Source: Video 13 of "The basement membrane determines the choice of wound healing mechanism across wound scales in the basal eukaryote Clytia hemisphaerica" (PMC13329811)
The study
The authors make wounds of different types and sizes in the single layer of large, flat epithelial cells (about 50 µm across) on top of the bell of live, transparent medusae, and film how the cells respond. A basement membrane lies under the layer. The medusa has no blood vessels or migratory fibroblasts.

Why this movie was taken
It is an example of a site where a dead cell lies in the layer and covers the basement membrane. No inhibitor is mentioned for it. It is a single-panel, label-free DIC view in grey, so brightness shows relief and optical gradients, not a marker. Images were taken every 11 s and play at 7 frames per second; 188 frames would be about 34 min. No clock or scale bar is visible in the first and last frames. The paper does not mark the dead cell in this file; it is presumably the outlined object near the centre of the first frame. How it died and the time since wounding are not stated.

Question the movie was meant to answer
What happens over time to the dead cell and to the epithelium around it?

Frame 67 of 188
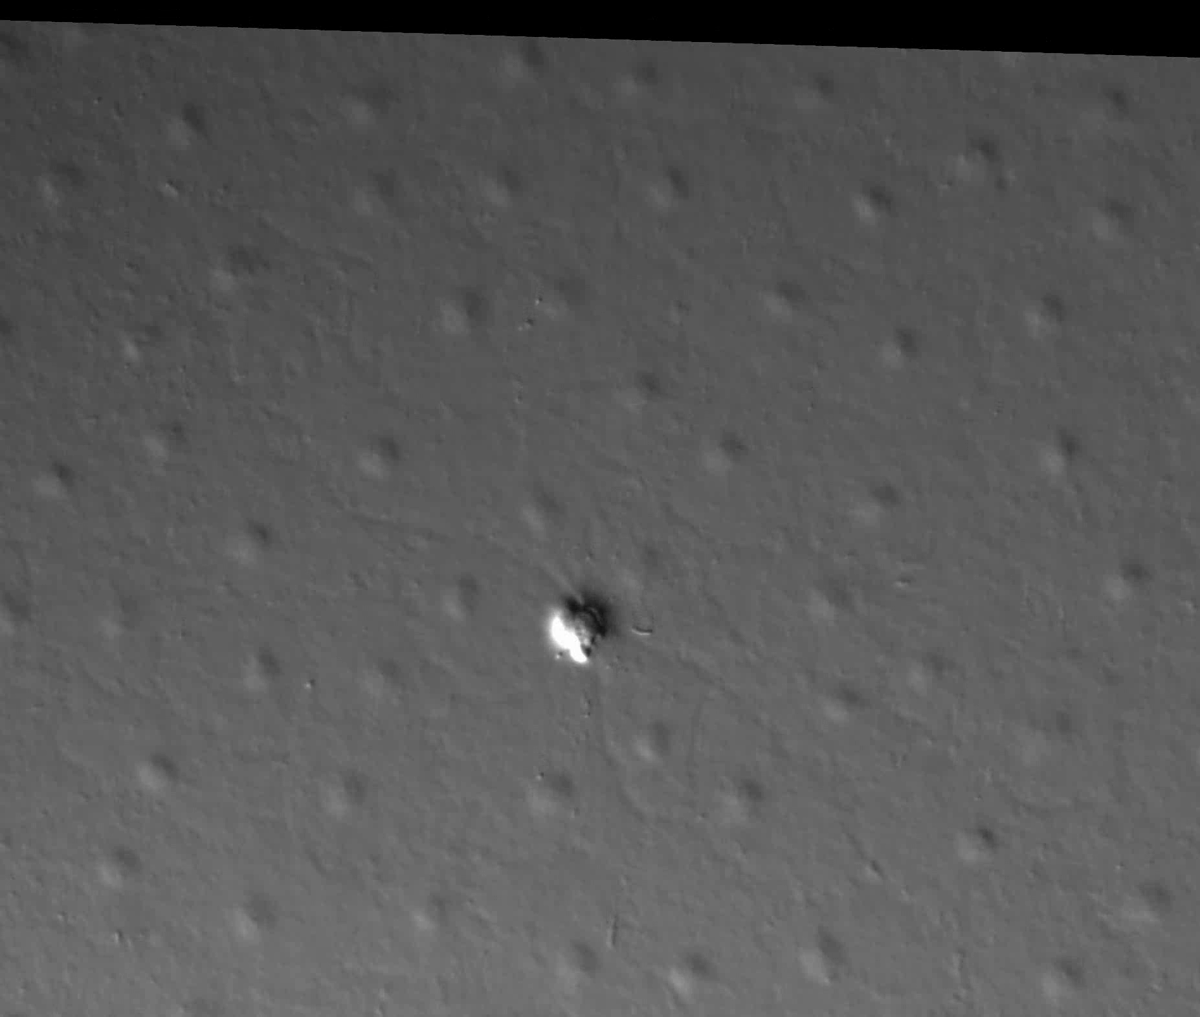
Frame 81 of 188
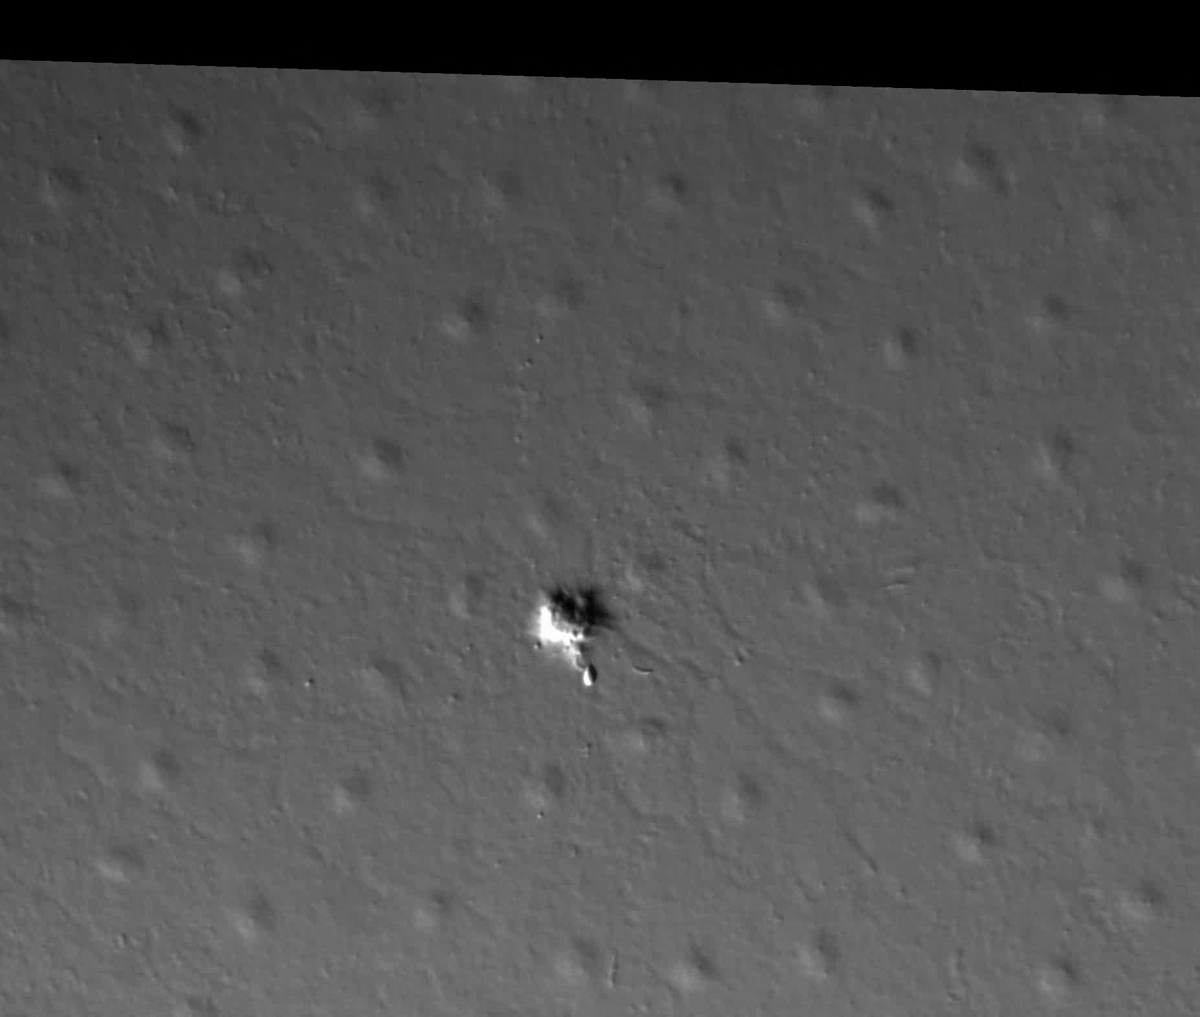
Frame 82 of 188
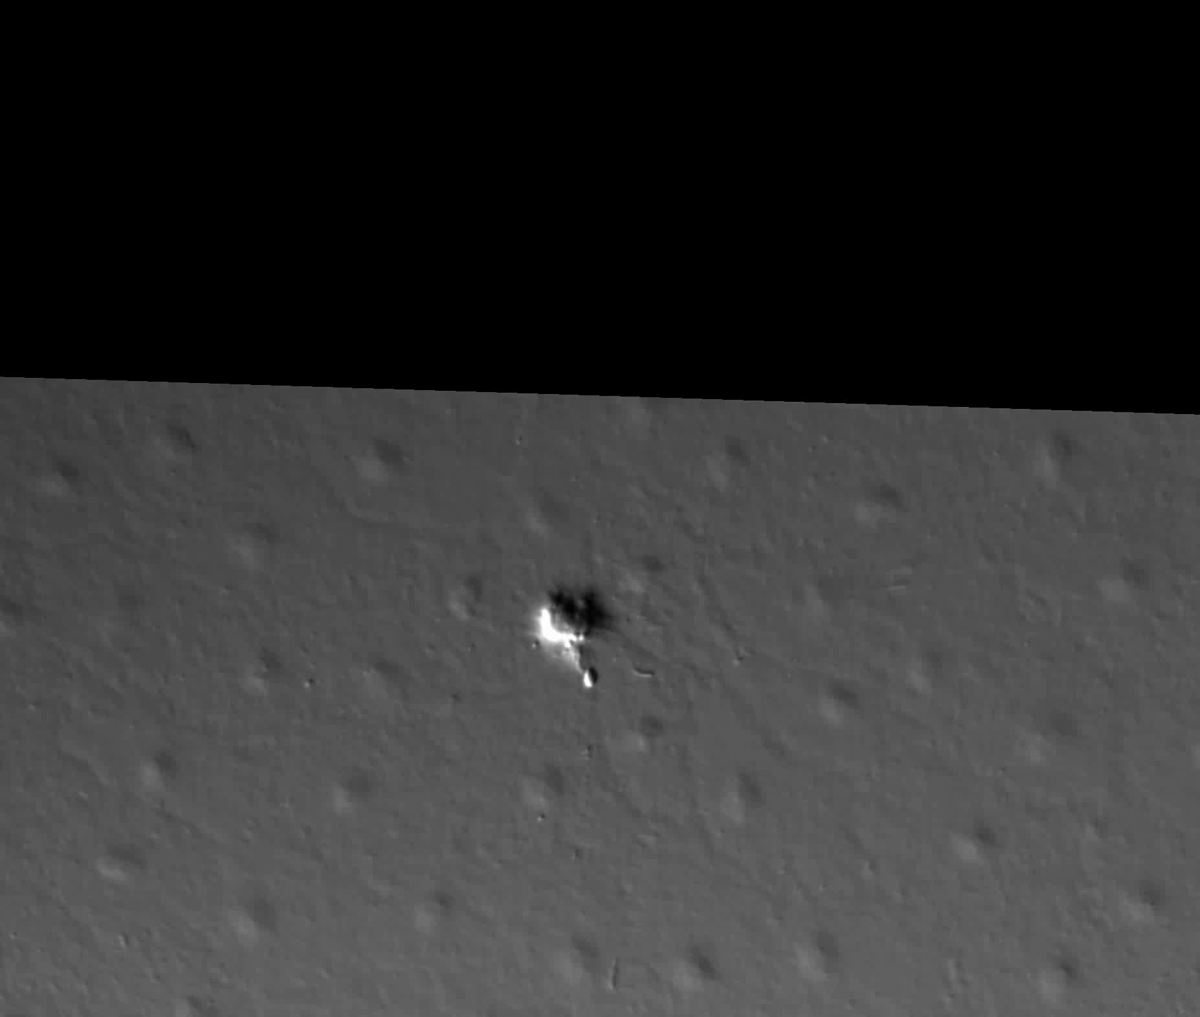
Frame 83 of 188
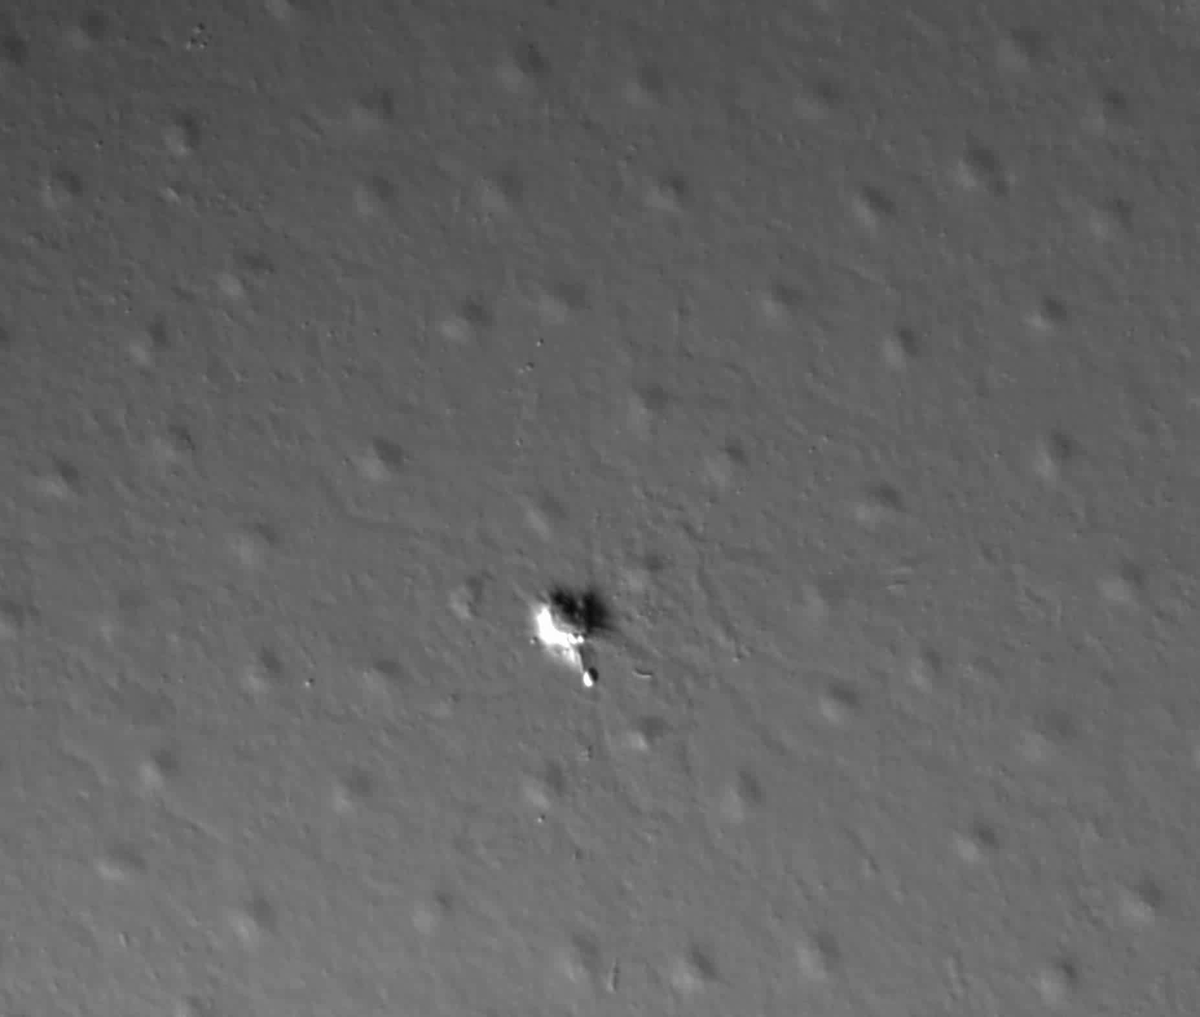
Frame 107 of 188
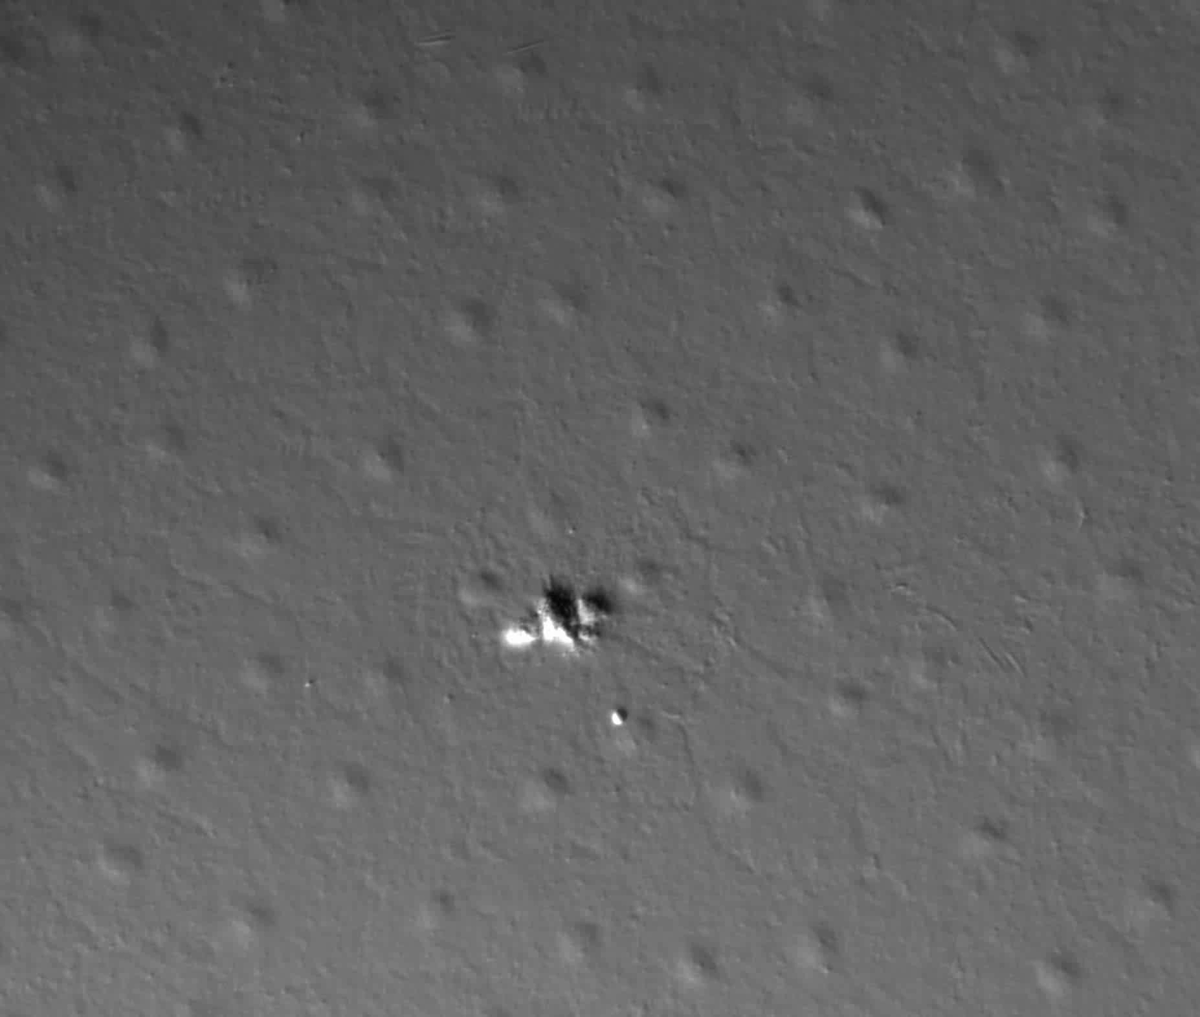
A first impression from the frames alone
One second-row nucleus travels far toward the site while cells beside and behind it hardly move. Frames: this nucleus barely shifts before about frame 52, then moves steadily toward the corpse until the end. By eye from the contact sheets it covers roughly half of the corpse's original length and ends distinctly closer to its adjacent nucleus. The nearer nucleus between it and the corpse moves less while it can still be seen, and nuclei farther out move little. Inference: simple radial convergence should move the nearest nuclei most, so this cell may be elongating, its nucleus may be moving within it, or cells may be rearranging one row back. The notes treat the approach as a local average and do not single out this cell.

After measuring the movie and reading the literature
One distant nucleus moves furthest toward dead cell
While a jellyfish skin sheet squeezed out one dead cell, one nucleus about two rows away moved roughly 17 micrometres toward the site, the furthest of 47 tracked objects, but five others also moved far, so it is the extreme of a patchy response rather than a lone exception.

The deciding test, a membrane label showing whether the cell or only its nucleus moved, cannot be run on this label-free movie. What follows is one nucleus, at one dead cell, in one animal.

When the Clytia exumbrella squeezes out a dead cell, the simplest expectation is that the nearest nuclei move most. On average this holds: mean inward movement falls from 37 px within 250 px of the corpse to 2 px beyond 450 px. The scatter is as large as the trend, however.

The nucleus picked by the first reader is real and is the extreme: 78 px, about 17 um, almost straight at the site, 1 of 47 tracked objects (median 20 px). Its side neighbour and the one behind move 24 and 26 px. Drift and focus do not explain this, since the neighbour under 100 px away does not share it.

It is not alone. Six of 47 objects move over 40 px, one of them 62 px from 357 px away, and two on the left move outward. Nor did it always lead. The nucleus in front was ahead at frame 50 and behind by frame 116, when debris covered it. Another first-row nucleus led until about frame 100. About half of the path comes after the front nucleus is hidden, so "moves further than the cell in front" holds only for part of the movie. The motion is not steady either.

What moved? Three of four surface marks near the cell shift only about 9-22 px after frame 46, while the same tracking recovers 64 px for the nucleus. The fourth moves about 40 px with poor scores. A finer texture test failed its control. If the marks are cell outlines, the cell stretched and its nucleus slid forward; if they are folds in the underlying matrix, the whole cell may have moved. Neighbour relations hardly change, but this rests partly on a doubtful mark and a frozen position. I put deformation with nuclear shift at 45%, ordinary uneven strain at 25%, and cell rearrangement at 20%.

In S9, the one other movie that could be used, a single column of nuclei fades in order from the edge. There is no second dead-cell movie.

In the parts read, the source treats S13 only as purse-string extrusion, though it shows active submarginal cells at large wounds. Earlier Clytia tracking saw smooth sheets. Nearest in kind, fly embryo cells stretch and intercalate rows behind a wound. What remains new is small: the uneven response at a cnidarian dead-cell site, with one second-row nucleus as its extreme.

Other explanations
1) Ordinary non-uniform tissue strain, with #27 just the extreme: 25%. For: 6 of 47 move over 40 px; the spread (SD 16-26 px) is as large as the trend; #77 is nearly as odd; #7, #17, #22 also drift down late. Against: #32, 76-100 px away, moves only 24 px.
2) Whole-cell movement with rearrangement one row back: 20%. For: gap behind widens and #27 ends beside #32; one of 4 marks moved about 40 px. Against: the other three lag. Not excluded.
3) Fusion with a front cell and transport of the nucleus: 4%. Known in Drosophila; untested here.
4) A migrating or non-epithelial cell: 3%. Its relief looks like the other nuclei.
5) Focus, registration or identity error: 3%. The path is continuous.

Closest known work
Nearest: PMC3994776 (passages opened), Drosophila embryo: cells several rows back stretch toward a wound and intercalate. Same: uneven active response behind the first row. Left as new: a dead-cell extrusion site in a cnidarian, and one second-row nucleus passing its neighbours.
PMC5735930 (passages opened), same animal: nuclei traced at a large wound; smooth, "no jostling or rearrangement". Differs in wound type and uniform motion.
PMC13597085 (passages opened), Drosophila pupa: fused cells overtake neighbours and nuclei move sideways; fusion is not shown here.
PMC7810754 (passages opened): actin in neighbours of an extruding cell; returned passages held no second-row tracking.
PMC13329811 (source).

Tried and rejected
Affine correction from far nuclei (changes #27 by about 5 px). Texture riding (failed its control). Uncurated automatic peaks (too many texture peaks). Front ridge b (moved about 40 px, low scores; reported as a result against). S10, S12, S14 as repeats. The stronger claim that #27 outran all first-row nuclei: dropped, because #35 led until about frame 100, #55 moved 56 px, and NE and L were hidden.

